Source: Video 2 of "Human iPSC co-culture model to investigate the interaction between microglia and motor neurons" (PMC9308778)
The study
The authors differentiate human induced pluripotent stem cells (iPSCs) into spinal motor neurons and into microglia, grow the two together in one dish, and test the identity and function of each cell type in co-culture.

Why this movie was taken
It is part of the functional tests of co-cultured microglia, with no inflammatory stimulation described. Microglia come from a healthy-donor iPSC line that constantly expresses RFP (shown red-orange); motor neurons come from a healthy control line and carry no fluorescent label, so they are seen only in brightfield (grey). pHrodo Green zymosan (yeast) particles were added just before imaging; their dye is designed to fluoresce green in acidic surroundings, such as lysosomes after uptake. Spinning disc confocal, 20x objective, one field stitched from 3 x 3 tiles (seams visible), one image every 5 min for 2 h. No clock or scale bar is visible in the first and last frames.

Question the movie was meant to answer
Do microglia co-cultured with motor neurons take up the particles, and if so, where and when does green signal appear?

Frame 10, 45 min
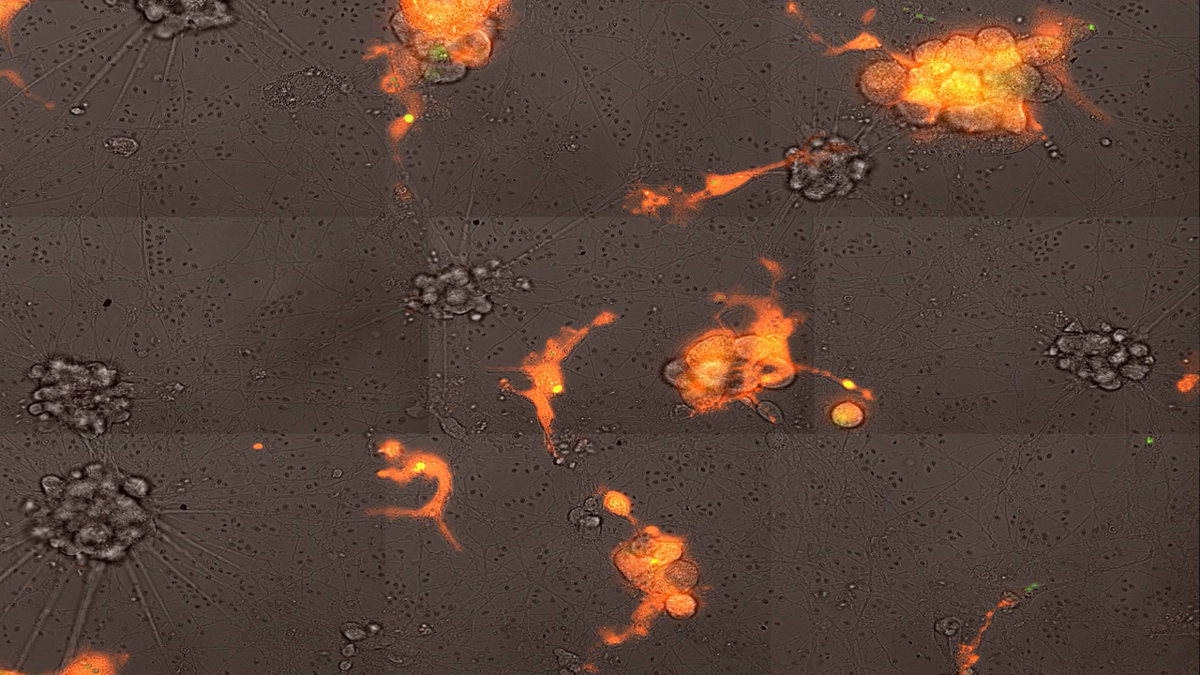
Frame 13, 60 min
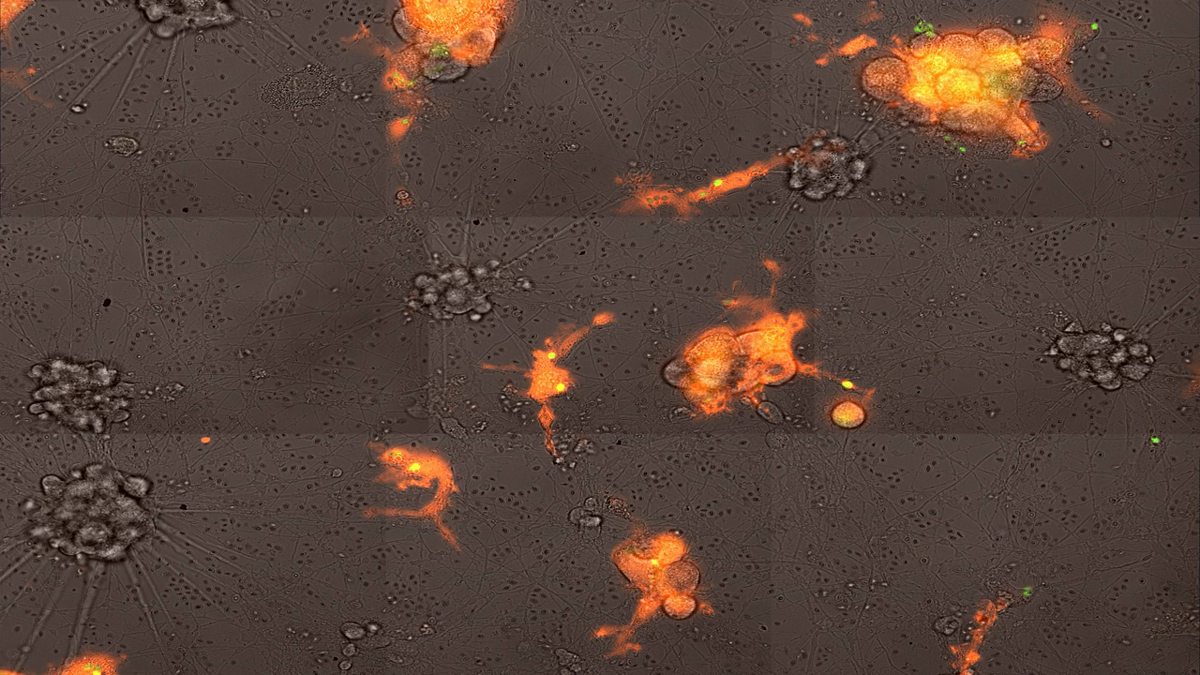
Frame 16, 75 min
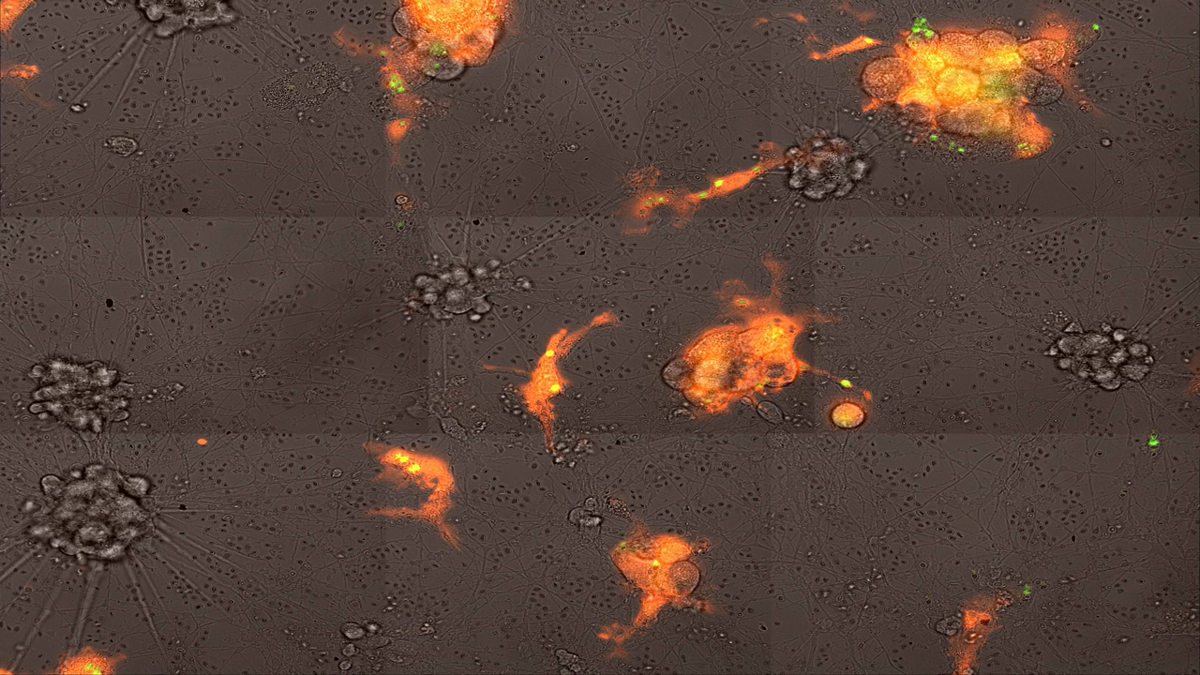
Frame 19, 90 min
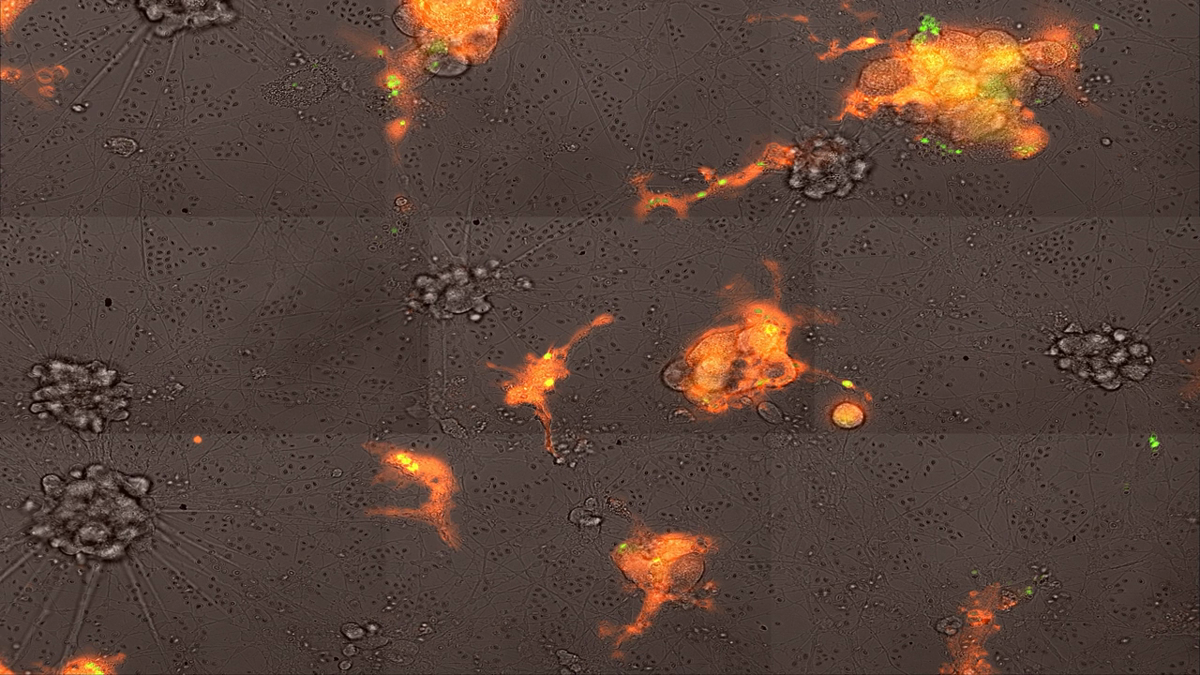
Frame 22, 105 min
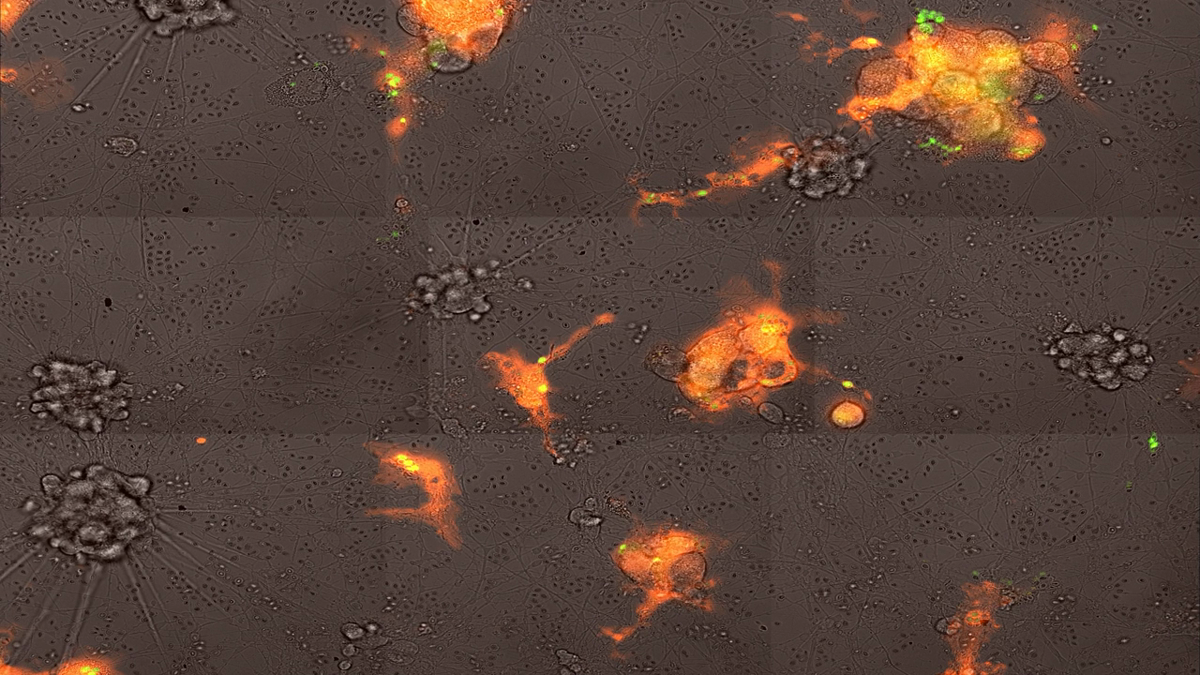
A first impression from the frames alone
Among the strongest pHrodo signals lie over cells with little or no RFP. Seen: from about 40-55 min discrete signal appears outside clear RFP at this cluster's margins. It grows into dense patches by 120 min, partly over a flattened granular cell. Known: transgenes can be silenced in iPSC derivatives, dying cells leak RFP, and some neural cells phagocytose. Inference: these may be microglia that silenced or lost RFP, thin lamellae with too little RFP to see, or non-microglial phagocytes. If non-microglial, particle uptake in this co-culture is not limited to the labelled cells.

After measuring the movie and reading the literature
Some yeast-eating cells show little microglia label
In a dish where only the microglia should glow red, 5 of 21 clear spots of "eaten yeast" signal at 105 minutes lie outside any visible red cell, most likely in microglia with too little red label to see, although no marker stain identifies them.

First, what cannot be tested: the movie has no lineage stain, no microglia-free dish and no separate red channel, so neither the owner of the green signal nor the reason for low red can be settled.

What is seen. Only the microglia carry RFP. At the rim of the upper-right cluster, pHrodo signal absent by threshold through 40 min rises steadily to 120 min. At 105 min, 5 of 21 clear green objects in the field, holding 31% of the punctate signal, lie outside any visibly red cell. They form four sites, three at this one cluster. The top patch ranks first of 21 then and second of 20 at the end. The other 16 objects sit in or against red cells, so the paper's conclusion that microglia take up yeast stands. Automatic cut-offs gave unstable shares at 120 min (2 to 8 of 20), and four objects they called red-poor lie in thin red processes. I rely on the inspected count, which is unblinded.

Green is not a property of settled yeast: dark particles in empty areas and around neuron clusters stay dark. The top patch gathers particles, moves and reaches toward new ones, as a living phagocyte would. This applies to that site only.

Who might own it. Two of two red-dim round cells that I followed in microglial clusters later carry weak green, and Movie S1 holds one such dim cell. I therefore favour microglia with little visible red, about 60%, without choosing between a low or silenced reporter and thin cell parts. Silencing of reporters is known in iPSC derivatives but is not measured here. Red beneath the patches is slightly above display bleed at three of four sites, so hidden RFP remains possible.

Two cells abruptly lost their red and left granular bodies. Neither turned green, though one was followed for only two frames. Rupture is thus real in this dish but unsupported as the cause. The isolated spot among neurites, 1 of 4 sites, has no red neighbour and nearly vanishes at the end; a non-microglial eater or an extracellular heap is possible there.

The paper. The text assigns the dots to co-cultured microglia. Fig 5D shows, without arrowhead or comment, one red-negative cell full of green at 120 min. No supplementary legend covers this experiment beyond the movie title. The nearest earlier study, PMC5470330, used the same assay. What is left is a modest caution: in this field, visible RFP is not a complete mask for the green signal.

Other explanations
1. Non-microglial phagocyte from the motor-neuron culture (about 10%). For: 1 of 4 sites, (1152,442), lies on RFP-free granular material among neurites. Against: N1-N3 show no green in any frame and 3 of 4 sites adjoin an RFP-positive cluster. Not tested: identity.

2. RFP lost by rupture (about 10%; chiefly for the lower granular region). For: abrupt loss happened in 2 cells: (880,80), R-B 133 to 57 between f23 and f24, and (615,515), 87 to 25 between f12 and f13, both leaving granular bodies. Against: 0 of 2 bodies turned green afterwards, though the first was followed for only 2 frames; the top patch is motile; the lower region was already RFP-free at f1.

3. pHrodo glowing on extracellular heaps or debris, or a particle-bound dye effect (about 10%). For: the isolated spot falls from 5491 to 215 between f23 and f25, and uptake itself is not shown, only green. Against: dark particles in control areas.

4. Focus or optical sectioning, so that an RFP-bright cell lies out of the red plane (about 10%). For: the cluster is thick, and dim RFP comes to overlie the lower region later (R-B 20 at f1, 79 at f25). Against: thin RFP processes elsewhere read 44-84 above background at the 90th percentile. No z-stack to test it.

5. Autofluorescence or bleed-through: accounts for green present at f1, e.g. (446,72), not for signal appearing at 40-55 min.

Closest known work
Nearest: PMC5470330 (opened by keyword). Same group and assay; RFP microglia from a multi-copy EF-1alpha lentiviral line in neuron co-culture; pH-sensitive zymosan visible inside them within 1 h. The passages read mention no RFP-low cells with signal. Left as new: only that, in this one field, 5 of 21 green objects fall outside visible RFP.

PMC7401084 (opened by keyword): iPSC reporter transgenes vary by clone and are silenced in haematopoietic and cardiac differentiation. Same possible mechanism; different locus (AAVS1) and no phagocytosis.

PMC5974442 (opened by keyword): AAVS1 ZsGreen iPSC macrophages made to avoid silencing, with pHrodo zymosan imaging; no co-culture.

PMC13606736 and PMC11710131: search abstracts only, leads on lentiviral silencing and on astrocyte phagocytosis.

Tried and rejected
Green minus red as detector over-counts RFP-free signal because red hides green. Top-hat of G-B also picked up RFP blobs, so a peak and hue filter was added. Ring-RFP cut-offs proved unstable and misclassified thin RFP-positive processes, so the f22 objects were judged one by one, unblinded. My first sampling box for the isolated spot missed it (corrected). Settled particles greening on their own and RFP-emptied bodies lighting up were tested and not seen. Absolute RFP cannot be recovered from an 8-bit merged, compressed and clipped movie.

